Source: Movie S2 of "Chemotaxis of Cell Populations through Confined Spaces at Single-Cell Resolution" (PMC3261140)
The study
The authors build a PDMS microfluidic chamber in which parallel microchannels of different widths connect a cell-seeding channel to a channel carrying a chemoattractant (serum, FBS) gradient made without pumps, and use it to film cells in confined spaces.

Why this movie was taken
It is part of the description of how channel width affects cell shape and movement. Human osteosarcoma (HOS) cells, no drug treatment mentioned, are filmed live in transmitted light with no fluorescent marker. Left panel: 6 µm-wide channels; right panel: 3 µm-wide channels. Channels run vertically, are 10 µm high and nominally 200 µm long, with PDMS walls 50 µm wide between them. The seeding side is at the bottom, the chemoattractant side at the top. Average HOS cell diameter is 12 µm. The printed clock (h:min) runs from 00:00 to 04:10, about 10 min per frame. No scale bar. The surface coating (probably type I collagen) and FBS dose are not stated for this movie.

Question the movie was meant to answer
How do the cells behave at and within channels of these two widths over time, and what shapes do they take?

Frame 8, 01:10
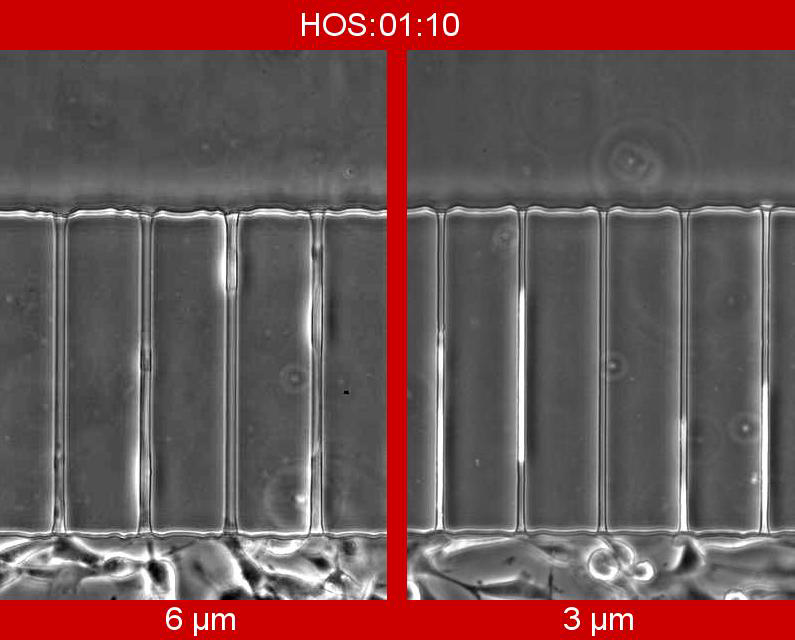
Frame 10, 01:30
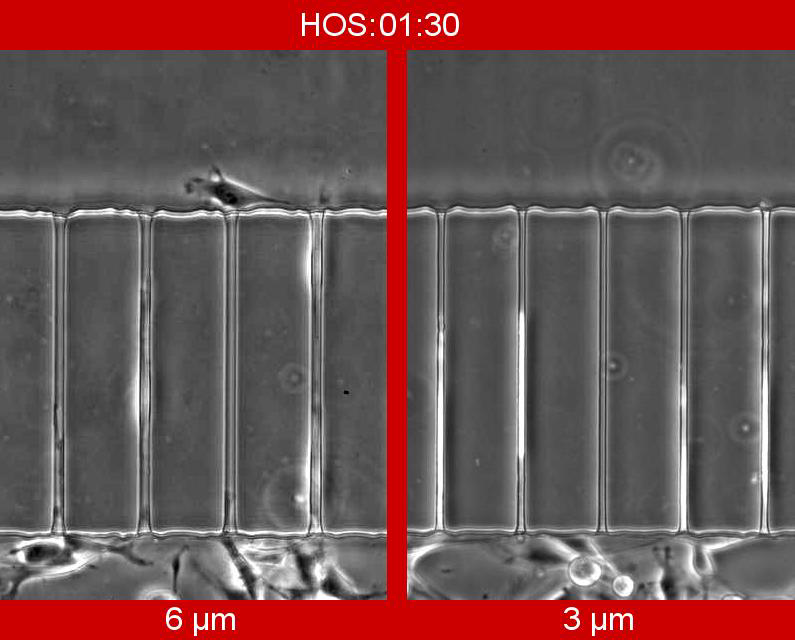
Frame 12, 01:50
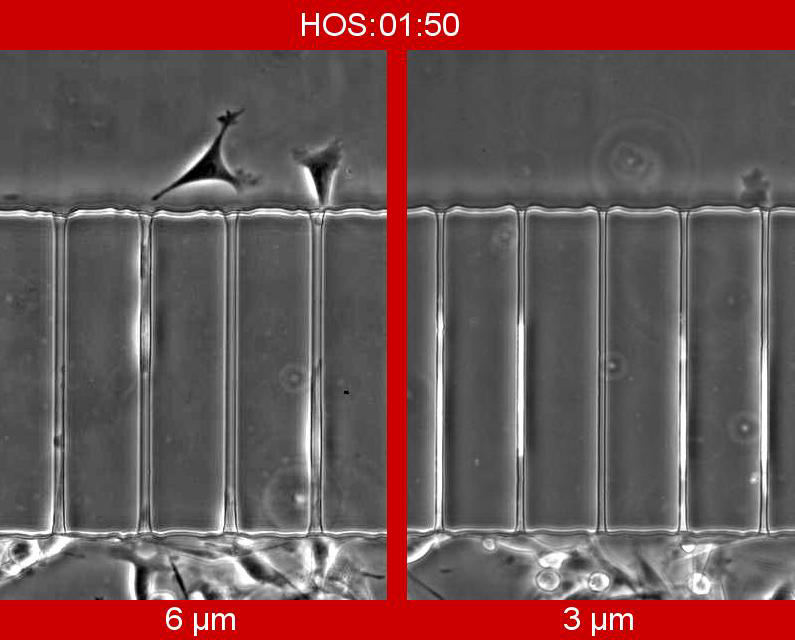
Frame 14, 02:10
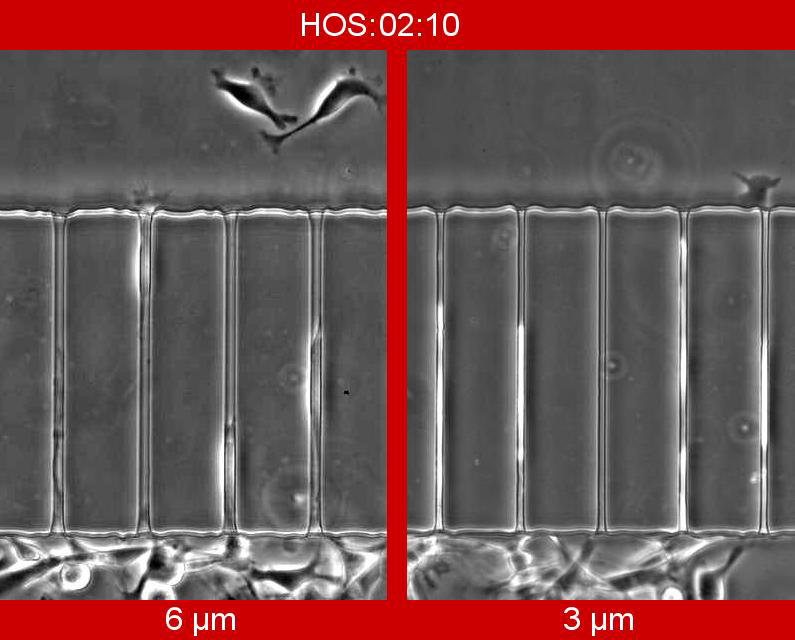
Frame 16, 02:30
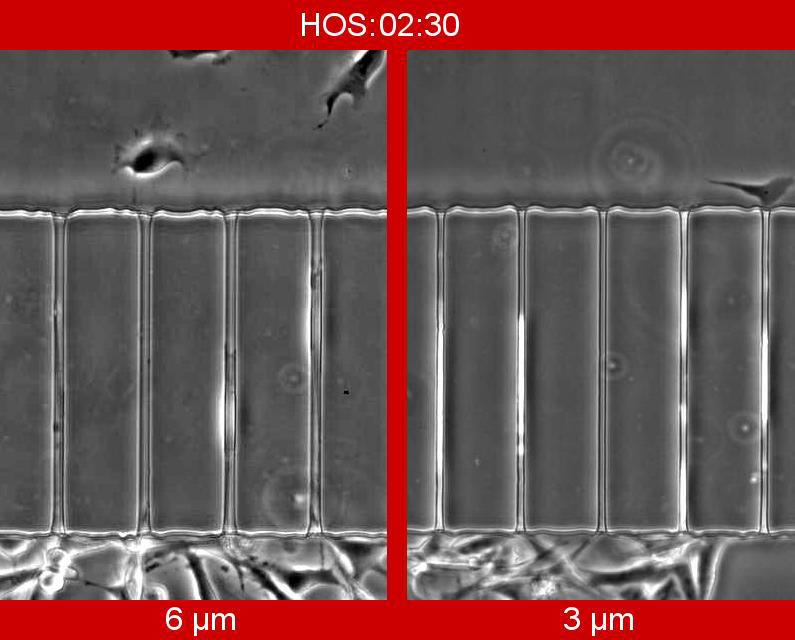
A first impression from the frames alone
An enclosed 3 µm cell loses its protrusions, becomes a smooth phase-bright rod, then dims and beads: possible mitosis in confinement, not only migration arrest. The front recedes slowly from about 150 to about 128 µm while the rear stays near 45-48 µm. By 03:30 the cell is a compact, evenly bright rod with no clear leading process. It then shortens and dims at 03:50 and is beaded at 04:00-04:10. The notes propose squeeze-induced damage. Another reading is that the cell tried to round up for division inside a gap too narrow for rounding, stalled for hours and then died. Confinement is known to delay mitosis in other cell types, and round, probably dividing cells are present outside the channels. Nuclear rupture, or a cell that was already unhealthy, would look similar without labels.

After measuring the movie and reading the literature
Channel cell pulls in, stalls, then collapses
In one cell in one movie, a bone-cancer cell that had almost crossed a 3 µm channel pulled its long front back within ten minutes, sat as a bright rod for about two and a half hours and then collapsed into beads; it probably died, the cause is untested, and the same cell appears to be the paper's own example picture of a cell in a 3 µm channel.

Neither mitosis nor death can be tested here: the movie has no nuclear, cell-cycle or death marker. What follows rests on one cell, in 1 of 4 occupied 3 µm channels of Movie S2, and the full sequence was found in 0 of 2 other movies.

The event is real and sharper than first described. For an hour the cell migrated well, and its thin leading process reached at least 193 of 200 µm at 01:00. Ten minutes later nothing above background remained at 162 µm or beyond (with an empty-channel control; images). It shortened for another half hour, then stayed a rod 74-87 µm long without net advance until 03:40. It was alive enough to move its rear and form a transient blob there. By 03:50 it had shortened and dimmed, and at 04:00-04:10 it was beaded. Drift is negligible, and cells in the other occupied channels did not bead, although the front of the channel 1 cell also fell back late on.

Death is the likely reading of the end (about 85%), but the movie stops soon after. The cause of the stall is open. In favour of mitosis, cells usually withdraw protrusions before dividing, and confined HeLa cells can be delayed and die in mitosis. Against it, no chromosomes or daughters are seen, the rod is saturated, a furrow is not supported (neck in 1 of 9 frames), the hold barely exceeds the published 140 min limit, and the halo is no larger than in a neighbour. Elongated cells can also divide without delay in collagen. In Movie S1, 2 of 3 bright rods stayed nearly still for hours without collapse, and smooth rods are the paper's ordinary 3 µm shape. I put mitosis near 20%. Simple lateral squeezing is not favoured either, because 3x10 µm channels did not kill cells in a later study.

The paper does not report the stall or collapse. Its Figure 3e example of a 'morphologically de-polarized' 3 µm cell is probably this cell at about 03:20-03:40: rod length and three fixed marks agree (ratio 0.38 versus 0.37; 0 of 4 other channels match), with an 8% scale mismatch and by-eye measurement against it. If so, the pictured cell had made no net progress for over 100 min and collapsed within half an hour. That is a caution about one example image, not about the paper's speed data.

Nearest opened paper: PMC3382600. An H2B reporter with a death dye would decide.

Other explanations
MITOTIC ENTRY, ARREST AND DEATH (~20%). For: withdrawal of protrusions before division is usual (>95% of HT1080, >99% of MDA-MB-231 in 3D collagen); 3 µm-high confinement delays HeLa mitosis and causes death in mitosis; a large round, possibly mitotic cell lies outside (frames 2-10). Against: no chromosome signal (core saturated), no daughters; elongated division is not delayed in 3D collagen and occurs in 12 µm channels; the ~150 min hold only just passes the 140 min limit used; halo shade is as large in channel 1 without any such event; the rear neck was found automatically in 1 of 9 frames searched (frame 14), so it is no evidence for a furrow.
ESCAPE OR THINNING WITHOUT DEATH (~10-15%): cannot be excluded because only 2 beaded frames were filmed.
LATERAL SQUEEZE DAMAGE WITH p53 APOPTOSIS (part of the non-mitotic share, ~10%): PMC10427377 saw death in vertical 10x3 but not lateral 3x10 µm channels, the geometry used here, which speaks against it.
ARTEFACT (<3%): drift small, fixed wall marks and neighbouring channels unchanged.

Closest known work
NEAREST: PMC3382600 (opened): HeLa cells under 3 or 7 µm-high confinement show delayed mitosis and death in mitosis. Same: delay and death in rigid confinement. Differs: flat gap, visible chromosomes, no migration.
PMC4872764 (opened): cells withdraw protrusions before dividing; elongated division, not delayed in 3D collagen, and elongated in 12 µm channels. Differs: wider channels, successful division.
PMC10427377 (opened): fewer divisions in confinement; apoptosis in vertical 10x3, not lateral 3x10 µm channels, over days. 
PMC6324216 (opened): the passages found say nothing on division or death in channels.
PMC4696517, PMC7063569, PMC7423972 (abstracts only): mitotic rounding against confinement. PMC8423822 and PMC6563141 not opened.
LEFT AS NEW: only the single-cell sequence in an HOS cell in a 3x10 µm channel, and the probable identity of the Fig 3e cell with one that later collapsed.

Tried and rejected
Threshold 165 broke on the remnant (frames 24-26); the replacement also fragments at frames 25-26, so no lengths are quoted there. First dim-front trace failed on the channel wall; replaced by empty-channel subtraction. Rod texture as a mitosis test: saturated. Halo shade as a rounding signature: rises in this cell but is as large in channel 1, and the channel 5 measure returned nothing. Rear neck as furrow: 1 of 9 frames only. Movie S1 x=194 as a second collapse: not accepted. First reader's 'rear stays 45-48 µm': it ranges 29-59 µm, and 'front recedes slowly' misses the abrupt first step.

